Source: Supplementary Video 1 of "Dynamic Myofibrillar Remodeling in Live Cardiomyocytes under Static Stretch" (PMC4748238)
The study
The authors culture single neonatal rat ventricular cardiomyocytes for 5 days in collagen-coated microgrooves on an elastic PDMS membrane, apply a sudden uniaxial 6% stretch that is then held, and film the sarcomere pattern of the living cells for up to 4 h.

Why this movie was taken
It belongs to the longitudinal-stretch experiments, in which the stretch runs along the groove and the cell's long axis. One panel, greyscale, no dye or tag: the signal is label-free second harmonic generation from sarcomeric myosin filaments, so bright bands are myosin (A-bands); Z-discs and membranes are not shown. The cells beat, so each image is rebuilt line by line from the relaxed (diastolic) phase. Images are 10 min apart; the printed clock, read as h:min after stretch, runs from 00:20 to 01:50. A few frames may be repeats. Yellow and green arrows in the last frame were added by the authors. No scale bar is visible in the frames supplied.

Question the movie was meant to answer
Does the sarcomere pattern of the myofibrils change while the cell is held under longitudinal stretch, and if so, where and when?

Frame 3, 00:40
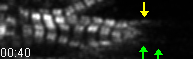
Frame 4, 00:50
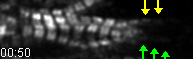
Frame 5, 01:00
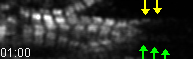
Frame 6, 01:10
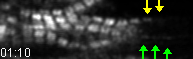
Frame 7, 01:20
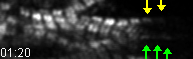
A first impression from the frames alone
A diffuse terminal streak becomes one compact A-band-like block within about 30-40 minutes. Frames: at 00:20-00:30 the upper myofibril ends in a blurred band with a faint streak beyond. From 00:40 a weak segment sits about one sarcomere further out. By 01:10-01:20 it is compact with dark gaps, and it is sharp again at 01:40-01:50 after dimming at 01:30. The established A-bands keep their number. Inference: myosin filaments already present along a strand were drawn into register, adding about one sarcomere in series at the free end rather than in mid-chain. A focus shift is a weaker explanation, because neighbouring A-bands are about equally bright at 00:40 and 01:50 while this segment is clearly stronger at 01:50. The movie has no unstretched control, so stretch is not shown to be the cause.

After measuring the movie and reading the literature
Blurred fibre tip becomes a clear muscle band
In one stretched newborn-rat heart cell, a blurred patch at the tip of one contractile fibre becomes a separate, brighter myosin band over about 90 minutes; this may be tip growth of the kind the paper reports, but a tip tilting into focus could look the same.

What cannot be tested comes first. The supplied movie has no other focal planes, no Z-disc marker and no frames before the stretch, so whether this is a new sarcomere, how it formed and whether stretch caused it are open. Everything below concerns one block on one strand of one cell, at ten time points.

At 20 min the upper myofibril ends in a clear myosin band (3) and a blurred tail. By 100-110 min the first part of the tail (block 4) is a separate band. Its peak relative to bands 1-3 rises from 0.42 to 0.72, and the gap before it goes from 0.08 to 0.42 in contrast. It gains more than any other of 36 bands in the cell (1.66-fold; next 1.30), and the rise survives correction by an older gap used as a focus gauge. Older bands on the same scan lines stay striped.

Several measurements weaken this. The gap almost disappears again at 90 min (0.11). Raw brightness of block and neighbours moves together (r 0.83). Against band 2 alone nothing rises until 70 min, and without the last frame the contrast trend is not reliable (p 0.09). The proposed 30-40 min conversion is therefore not established. Most important, uniform blur of the last frame fails to recreate the first, but blurring only the tip does: gap 0.08 and relative peak 0.43, against 0.08 and 0.42 observed. A slow tilt into focus is thus a serious rival, and comparisons with bands elsewhere cannot exclude it. Against tilt, the next band out dims in the last frame, and the authors say they recorded planes at +/-2 um as a check, but do not show them.

Tip signal rises from 0.27 to 0.43 of the older bands, so a fixed signal is not just rearranged. Second harmonic light grows with order as well as amount, so 'drawn into register' and 'new myosin added' remain untested.

The paper reports end addition from this movie, with three new sarcomeres on this strand, but its label 4 already covers the blur at 20 min. What the reader saw maturing is, in that count, old. End addition occurred in 5/18 stretched cells and any addition in 0/10 controls. Video 2 shows a related terminal gain, with jumps. The nearest other paper, PMC6307863, shows diffuse cardiac myosin stacking into A-bands directly. I put maturation at about 50% and tilt at 40%. Little is left as new.

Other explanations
Rival 1: the tip tilts or straightens into the focal plane, about 40%. For: blurring only the tip of the 01:50 frame (extra sigma 3 px, about 0.5 um, no gain loss) gives older gap 0.36, block gap 0.08, relative peak 0.43, against 0.28, 0.08, 0.42 observed at 00:20; reversal at 01:30; ridge rises 3-4 px; a tip-only change also evades the focus proxy and the 36-band comparison, since both use other places. Against: band 5 should be clearest when the tip is in focus, yet dims at 01:50 (51 to 31), though farther spots brighten then; Methods say planes at +/-2 um were recorded to exclude this, but none are shown.
Rival 2: the strand separates from the disordered neighbour below, about 8%. For: sideways shift, speckled tangle beside it. Against: block brightness rises too.
Rival 3: scan-line gating or display artefact, about 2%. Against: same-line bands stay modulated.

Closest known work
PMC4748238 (source, opened): same movie and end addition; what is left is only that block 4, labelled as existing, sharpens and gains relative brightness.
PMC6307863 (Fenix 2018, opened at passages; nearest other paper): live human iPSC cardiomyocytes, pre-existing beta-cardiac myosin filaments concatenate and stitch into A-band stacks, small unstacked filaments near the cell edge. Same: diffuse myosin becoming an A-band. Differs: spreading cells, tagged myosin, no imposed stretch, retrograde flow.
PMC12239948 (opened at passages): Drosophila flight muscle adds sarcomeres by division, no terminal addition seen; contrast case.
PMC9663467 (opened at passages): Z/M-line and costamere maturation in hiPSC cardiomyocytes; no such event in the passages read.
PMC5399620 (not opened, abstract only): unstriated myofibrils become striated in Drosophila under tension.

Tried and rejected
Free ridge tracing drifted onto the lower strand in some frames; replaced by fixed windows. A Video 2 tip threshold in a check caught yellow or white overlay at the right edge rather than the tip; redone on cropped columns. Band centroids were unstable (spacings 1.07 um at 00:30 and 0.76 um at 01:50), so nothing is claimed about spacing. Block half-width showed no usable trend. Rejected after checking: my first view that focus was a clearly weaker explanation (25%); it rested on uniform blur, and tip-only blur reverses that.

